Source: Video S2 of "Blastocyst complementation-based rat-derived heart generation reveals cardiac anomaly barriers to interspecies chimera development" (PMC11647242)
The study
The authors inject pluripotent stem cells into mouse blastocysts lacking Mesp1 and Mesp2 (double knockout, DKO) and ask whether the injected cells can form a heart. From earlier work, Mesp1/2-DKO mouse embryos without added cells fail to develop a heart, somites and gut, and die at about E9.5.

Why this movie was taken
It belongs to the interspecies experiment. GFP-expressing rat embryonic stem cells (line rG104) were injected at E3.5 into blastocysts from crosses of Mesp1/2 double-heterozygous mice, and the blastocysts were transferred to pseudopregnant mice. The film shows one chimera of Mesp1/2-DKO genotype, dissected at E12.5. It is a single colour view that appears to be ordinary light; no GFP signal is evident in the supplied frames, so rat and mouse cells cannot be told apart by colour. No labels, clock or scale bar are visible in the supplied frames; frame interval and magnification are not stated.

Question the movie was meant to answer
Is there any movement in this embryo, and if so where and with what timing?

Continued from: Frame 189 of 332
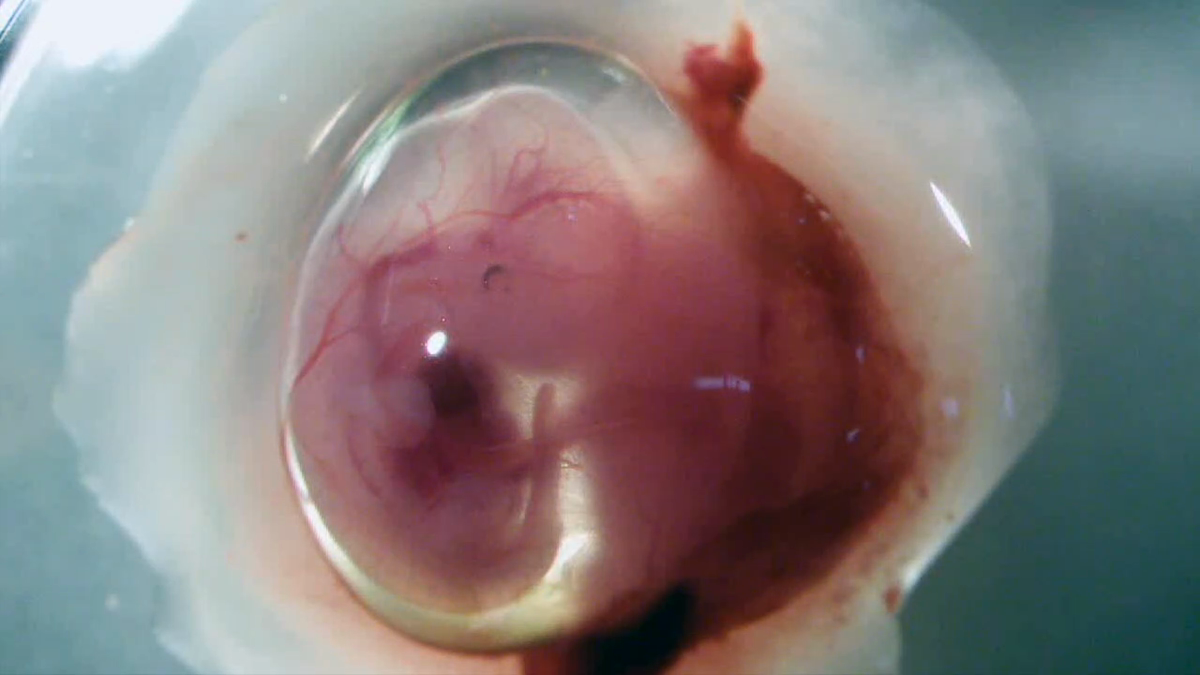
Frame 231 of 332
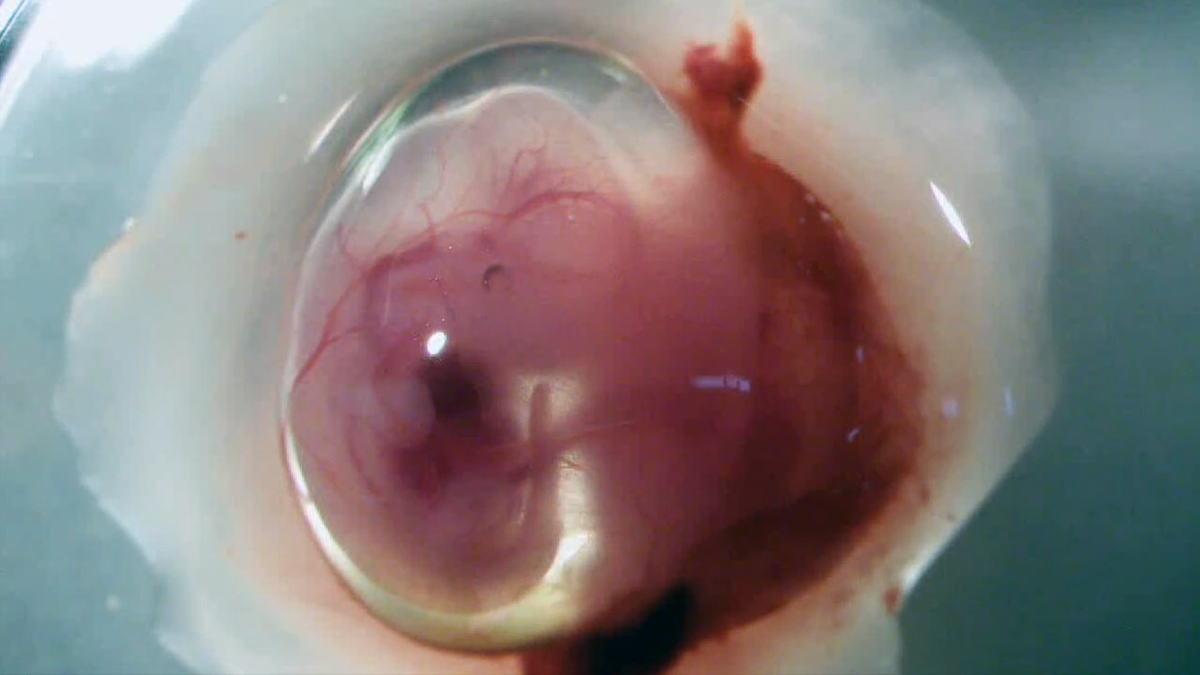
The ventricle ends its stroke and refills. Its margin is palest near frame 196, half dark again by frame 206, and close to its resting shade by frame 231, while the core beside the paddle stays dark. The tail tip, displaced at the start, is back in place within about 15 frames and then lies still. The head's faint darkening fades over the same period. Ejection, relaxation and filling thus repeat the earlier course closely, which is what a coordinated heart muscle does; disorganized twitching would vary from beat to beat.

The slender tail, lying across the cord, also carries developmental information. In normal mice, tailbud progenitors lengthen the body and supply paraxial mesoderm that segments into somites, a tissue the knockout fails to form. A tail this long suggests that the chimera rescued trunk and tail mesoderm as well as a heart, with rat cells probably filling much of that gap. Individual somites are not resolved, so that remains an inference.

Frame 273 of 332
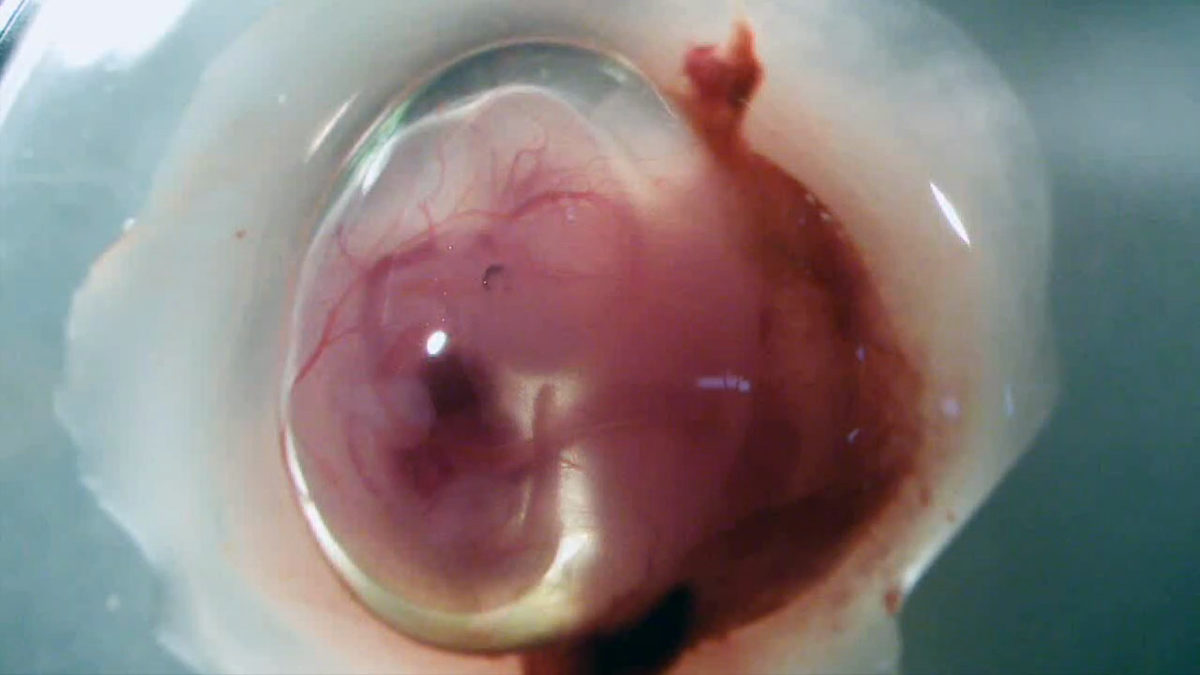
The heart rests until about frame 259 and then beats a fourth time. The presumptive atrium pales from frame 260, the ventricle's margin is darkest at about frame 262, and ejection passes halfway near frame 271, with the tail swinging outward again. The last three intervals between strokes are about 94, 80 and 85 frames. If the film plays in real time at 24 to 30 frames per second, that is roughly 17 to 21 beats a minute, against about 125 in a warm E12.5 heart (PMC3951091). Cooling or low oxygen after dissection would be a sufficient explanation, so the slow rate says nothing reliable about rat muscle.

The head vessels darken along their branches as the atrium contracts, before the ventricle fires, and so behave as veins joined to a working atrium. In human fetuses, atrial contraction slows forward flow in the great veins and reverses it when the heart is stressed (PMC5863249). Here the pulse reaches far out into the head, which could reflect strain in a cold, isolated embryo. Direction of flow is not resolved.

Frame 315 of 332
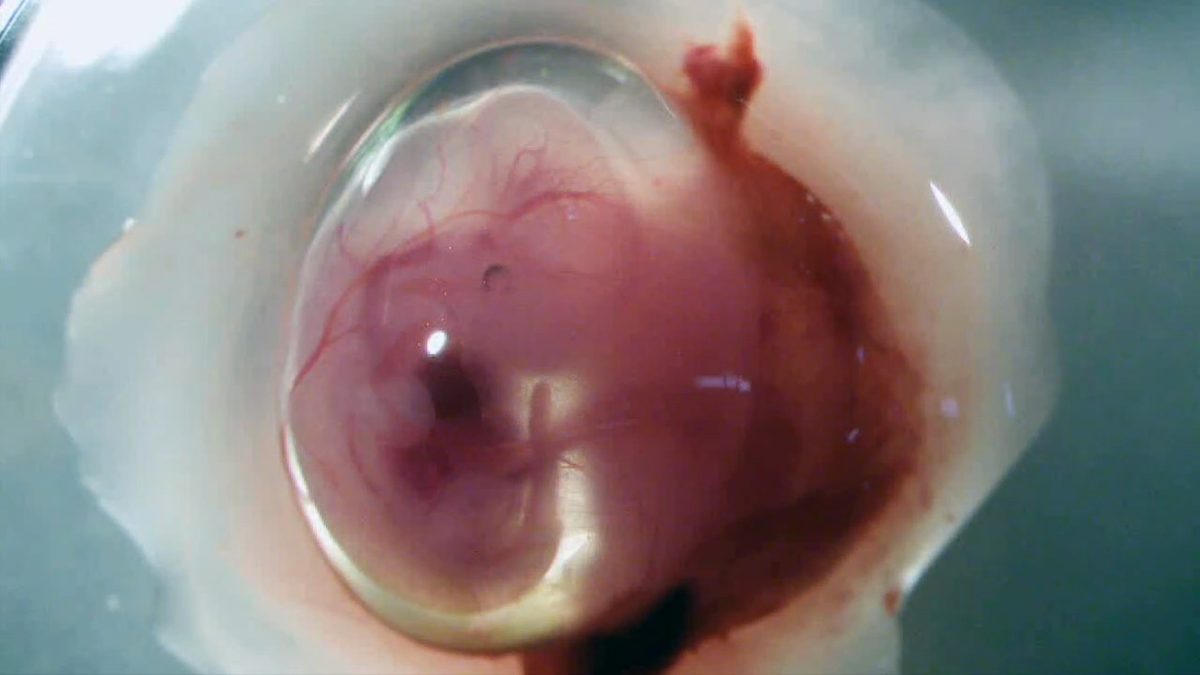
The heart completes its fourth stroke and refills. The ventricle's margin is palest at about frame 276, begins to darken after about frame 284, is half dark by frame 292, and nears its resting shade by frame 315. The tail tip peaks at about frame 274 and is home long before the ventricle is full. No new atrial contraction begins.

This filling is passive, since it happens while the atrium is quiet, and it restores about two thirds of the full swing in the ventricle's shade; in the earlier beats an atrial contraction added the rest just before ejection. In normal E12.5 mice in the uterus, inflow is dominated by the atrial wave, with the early passive wave only about 0.16 as fast (PMC3951091), because the stiff embryonic ventricle relaxes slowly and little time is available. A slow beat gives passive filling far longer, which could account for the difference, although shade measures blood volume only roughly.

The presumed liver keeps its position and does not contract. Rat cells probably built much of the heart, which this view cannot show.

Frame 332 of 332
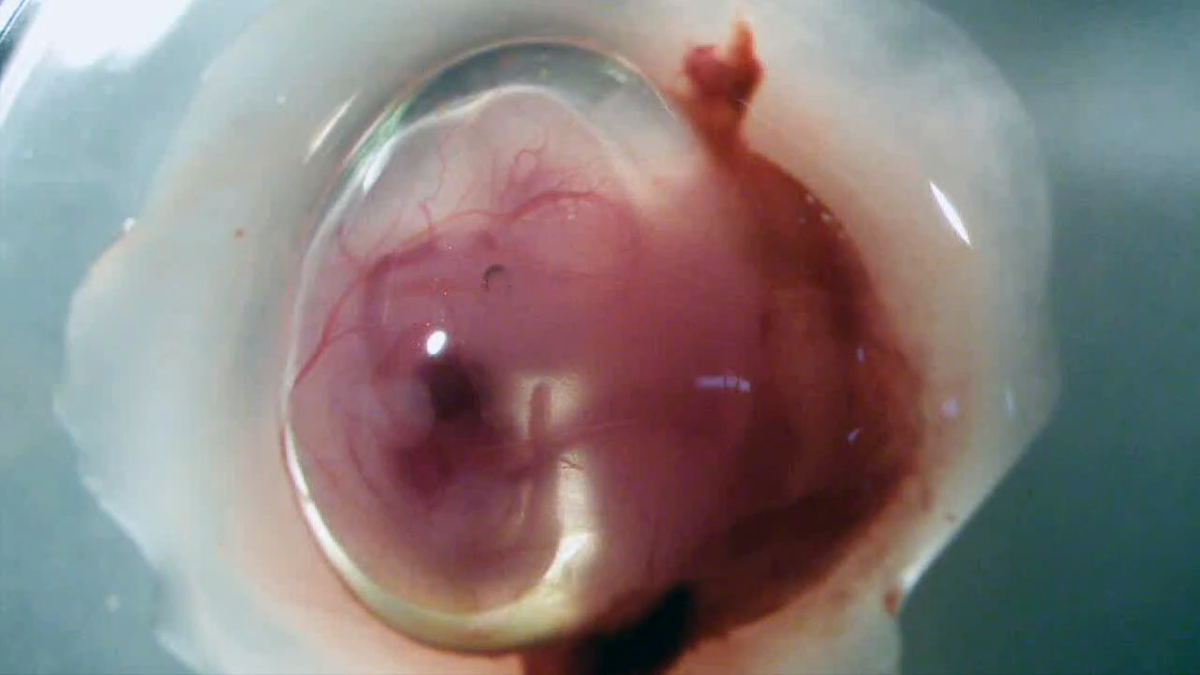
The film ends with the heart at rest between beats. The presumptive ventricle's margin darkens only slightly more, the atrium beside the limb-like paddle stays dark, and the tail, cord and head vessels are still. About 61 frames have passed since the last ejection, less than the shortest interval seen between beats, so this stillness is an ordinary pause and not an arrest.

The embryo therefore has a heart that contracts in order, atrium before ventricle, and sends a pulse into the cord, tail and head. The body agrees: in mammalian embryos oxygen diffuses only a fraction of a millimetre through living tissue, so a body with an eye, limb and tail needs circulation to reach this stage. Since the knockout alone makes no heart, rat cells probably supplied much of the muscle. What the view leaves open is their actual share, the true beat rate, and whether left and right chambers are both normally formed.

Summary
Mesp1/2 act in early mesoderm, and from earlier work knockout mouse embryos form no heart and die at about E9.5. Here rat ES cells were given the chance to fill that gap. At E12.5 the embryo has an eye-like pigmented crescent, a limb-like paddle, a curled tail, a cord-like band toward the placental side, and branching, blood-filled head vessels. A dark organ beside the paddle is the heart, and the redder, non-contracting part below it is probably liver.

The heart beats four times in the film. In each beat the core beside the paddle, probably atrium, pales while the neighbouring margin, probably ventricle, darkens and bulges; the margin then draws back and lightens as it ejects, and refills slowly. The film opens near the end of the first atrial phase. With ejection, the tail tip swings outward by about a quarter of its width, the cord's root darkens, and head and flank darken faintly. The paddle and the pale outer tissue do not move. Rat cells probably supplied much of the heart muscle, although no frame distinguishes the species.

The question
Yes, this embryo moves, and the source is its heart. Ventricular ejection passes halfway at about frames 12, 106, 186 and 271, so the intervals are about 94, 80 and 85 frames: repeated, but slightly uneven. Atrial contraction begins at about frames 96, 174 and 260, some 10 to 12 frames before the ventricle is halfway through its stroke, or roughly 13% of a cycle. One ventricular stroke follows each atrial one. The ventricle stays contracted for about 10 to 15 frames, and the rest of the cycle is refilling and pause. The pauses at frames 52–94, 125–167 and 315–332 contain no hidden beats.

The tail's swing is probably passive, driven by the arterial pulse, because it occurs only with ejection. No limb or trunk twitch was seen, and individual moving blood cells are not resolved. The frame interval is not stated; if playback is real time at 24 to 30 frames per second, the rate is about 17 to 21 beats a minute, far below the 125 or so of a warm E12.5 mouse heart (PMC3951091). Cooling or low oxygen after dissection is the simplest explanation.

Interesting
1. The head vessels darken along their branches during each visible atrial contraction, before the ventricle fires (about frames 95–102, 174–181 and 260–267). The atrium may be damming venous return or pushing blood back. I am fairly confident of the timing and moderately confident of the cause. Doppler or red-cell tracking in the neck veins of warmed chimeras and wild-type littermates would show whether flow reverses, and whether the rat–mouse heart is strained or merely cold.

2. About two thirds of the ventricle's refilling happens passively, and the atrium adds the rest. In normal E12.5 mice in the uterus, atrial filling dominates. The long pause could explain this, or the chimeric muscle could relax differently. My confidence is low, because shade measures volume only roughly. Rewarming the embryo while filming would separate the two: the passive share should fall as the rate rises if the pause is responsible.

3. The beats are coordinated, one ventricular stroke per atrial one. If rat and residual mouse cells share the heart, they must conduct to each other across species. Mapping GFP against calcium waves, especially in the pacemaker and atrioventricular canal, would test whether rat cells also built the conduction tissue. My confidence that much of the muscle is rat is moderate, since it rests on the knockout's failure to make a heart.

